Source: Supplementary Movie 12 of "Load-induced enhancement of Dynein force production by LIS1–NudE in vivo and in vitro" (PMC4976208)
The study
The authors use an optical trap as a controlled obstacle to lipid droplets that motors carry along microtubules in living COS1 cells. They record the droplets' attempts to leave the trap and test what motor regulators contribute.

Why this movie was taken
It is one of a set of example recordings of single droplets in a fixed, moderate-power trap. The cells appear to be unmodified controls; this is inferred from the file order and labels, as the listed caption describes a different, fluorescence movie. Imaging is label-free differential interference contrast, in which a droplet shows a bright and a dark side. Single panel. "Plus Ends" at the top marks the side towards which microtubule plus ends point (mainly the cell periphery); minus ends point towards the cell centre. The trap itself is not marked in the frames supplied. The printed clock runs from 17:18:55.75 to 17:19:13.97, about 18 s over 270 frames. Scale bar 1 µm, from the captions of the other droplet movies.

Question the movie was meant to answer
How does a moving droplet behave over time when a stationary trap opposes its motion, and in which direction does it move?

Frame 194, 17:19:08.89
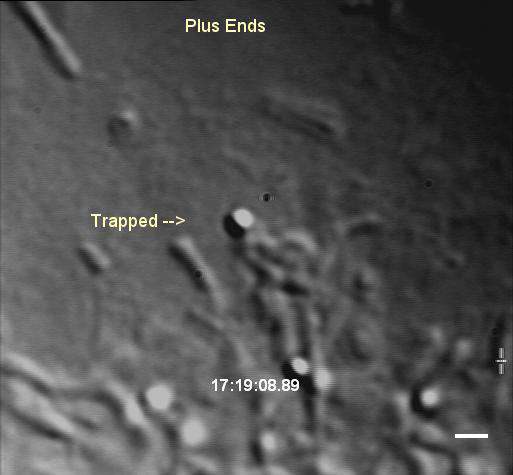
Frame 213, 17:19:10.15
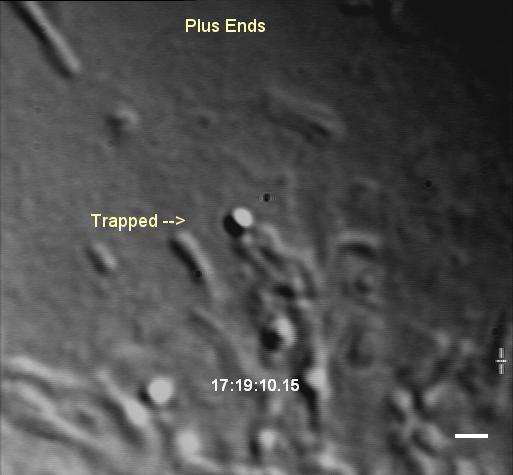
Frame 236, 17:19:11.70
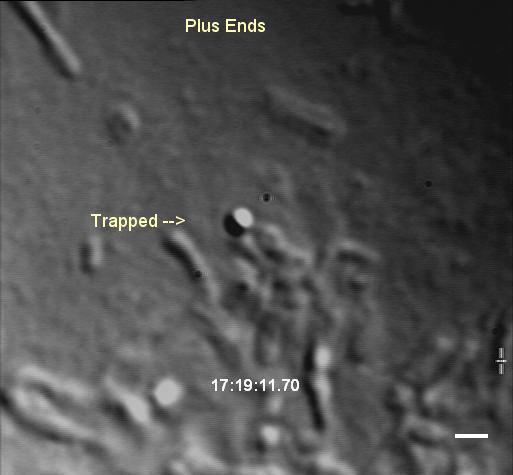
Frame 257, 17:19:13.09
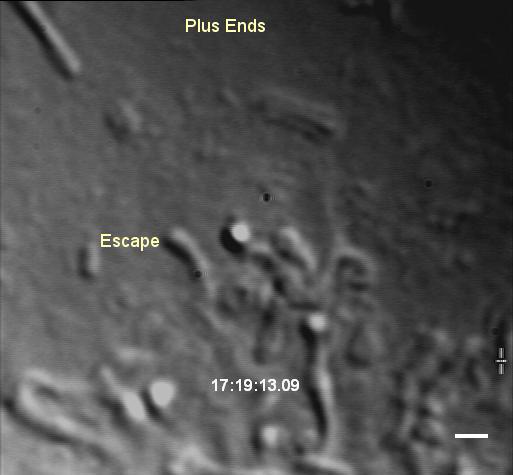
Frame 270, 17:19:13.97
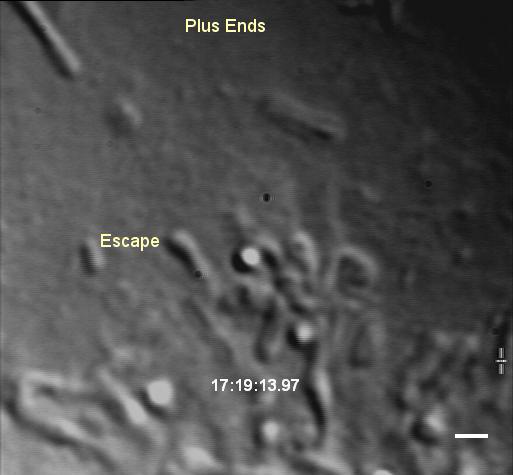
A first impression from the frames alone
The escaping droplet and an untrapped bright body start toward each other almost together, along what may be one connecting strand. Seen: between about 11.8 and 12.4 the trapped droplet loses its slight plus-ward lean and slides minus-ward, while the bright body jumps about 1.1 µm plus-ward, overshoots and slips back. Read from the sheets, their separation falls from roughly 5 µm to roughly 3 µm by 13.44. At 13.44 and 13.97 a bent contour runs from beside the escaping droplet toward the bright body. Inference: both may be tied to one tubule, or share a microtubule that slid or was released. The exit would then be partly a mechanical event in the network rather than only the droplet's own dynein winning. The notes treat the two motions as independent, and one coincidence could be chance.

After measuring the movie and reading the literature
Trapped droplet and inward body move toward each other
In one of five filmed escapes, a laser-trapped fat droplet began to shift toward the cell centre within about a fifteenth of a second of a bright body 5 micrometres away shooting toward it, but this single match, with no link seen to move with them, cannot show that the two are joined.

Labels and a many-escape test, which a claim of connection needs, could not be run. The closest available test, neighbours in other escapes, came out against a common effect: 0 of 4.

A lipid droplet held in an optical trap leaves toward the cell centre at the end of this movie. The first reader noticed a bright body farther inward starting toward it at nearly the same time, and suggested a connecting strand.

The paired motion is real in this one movie. The droplet is steady to 0.06 px until frame 238, then slides 0.09 µm inward. Within a frame the body leaves, travels about 1.6 µm outward in half a second, peaks near 4.9 µm/s and slips back. Separation falls from 4.9 to 3.3, then 2.9 µm. A stationary organelle excludes drift. But the exit starts at frame 250, 0.7 s later, while the body retreats. The match belongs to the droplet's first small step. Rises and pauses within an attempt are ordinary in the paper's traces.

A moving link was not found. A bent contour seems to run between them, but points along it did not shift along the axis beyond baseline. Against a wholly still network, some moved sideways, especially at exit, and the body's shaft moved 2 sd. Two of two earlier outward bursts of the body left the droplet within 0.14 px. A relaxing strand also predicts the wrong sign.

A shared, invisible microtubule is harder to dismiss. If droplet dynein reeled in a loose track carrying the body, opposite motions would start together and exit would follow once the track held. The body's speed is high for motors, however.

Chance is the plainest rival, though not a comfortable one. Nine fast inward-side jumps were listed in 223 frames, two of them toward the droplet. A jump of either kind within two frames of the onset has a chance near 0.18; one toward the droplet, 0.04. The pair was chosen after seeing it, so these understate coincidence, but the lower figure speaks against pure chance.

The text, figures and supplementary notes examined treat droplets singly. Note 5 rejects labile microtubules as the cause of adaptation, a different question. Microtubule movement as a contributor to organelle transport is an existing idea (the older paper could not be opened).

Verdict: the motion stands in 1 of 5 escapes; its cause is untested, with coincidence modestly favoured. It does not bear on the study's statistics.

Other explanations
(1) Shared microtubule, about 30%: droplet dynein hauls a loose track plus-ward carrying the body, or the body's motors push the shared track minus-ward. FOR: opposite signs, onset within a frame, exit after the body stops, low chance rate. AGAINST: 0 of 4 other escapes; 2 of 2 earlier bursts uncoupled (a link could form later); peak 4.9 µm/s is fast for motors (established knowledge, about 1-2 µm/s); the track is invisible.
(2) Wider network rearrangement moving both, about 13%: FOR: the arch on the right drifts minus-ward from 236-237, the curved organelle on the left shifts 1.5-3 px plus-ward after 239, a bright loop glides throughout and moves 3.3 sd at exit. AGAINST: arch flow is at baseline, its template match is poor, and jitter of about 1 px is common.
(3) Recoil of a pre-tensioned strand joining the two, about 5%: FOR: fast decelerating jump with slip-back. AGAINST: releasing the body would unload the droplet, which should not then move minus-ward; no axial shift of the contour.
(4) Stage, focus, splice or tracking artefact, about 2%: AGAINST: static reference still, frame difference normal at 239, both motions visible by eye.

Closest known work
Nearest opened: PMC13015778 (2026; abstract and reference passages only). Same: organelles may co-move with moving microtubules. Differs: a proposed model illustrated by neuronal nuclei; no trap and no opposed pair seen in the parts read. It cites Kulic et al. PNAS 2008, 'The role of microtubule movement in bidirectional organelle transport', which is not in the open collection and was not read; relevance is from the title only. PMC4976208 (source, opened in part): droplets treated singly. Not opened, abstracts only: PMC4674899 (elastic tether loading dynein-driven endosomes; artificial tether) and PMC6335402 (follow-up on CDK5 and NudEL). What is left as new: one timed pair of opposed motions at a trapped droplet's first inward step, without a demonstrated link.

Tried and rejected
Common drift: static reference still. Visible contour as an axially moving link: not found by flow or kymograph, though lateral motion exceeded baseline at exit. Coupling at all times: 2 of 2 earlier body bursts without response. A common effect at escapes: 0 of 4 other movies. Relaxing strand: wrong sign. Profile correlation 0.93 as proof: another window gives 0.90. A partner for the droplet's earlier excursion at 30-33: none apparent by eye; a listed jump at 31 was not toward the droplet. Sideways neighbour drift, about 6 px in s11 at exit and 14 px in s10 after the early slide, was seen but is across the axis and untested against chance.

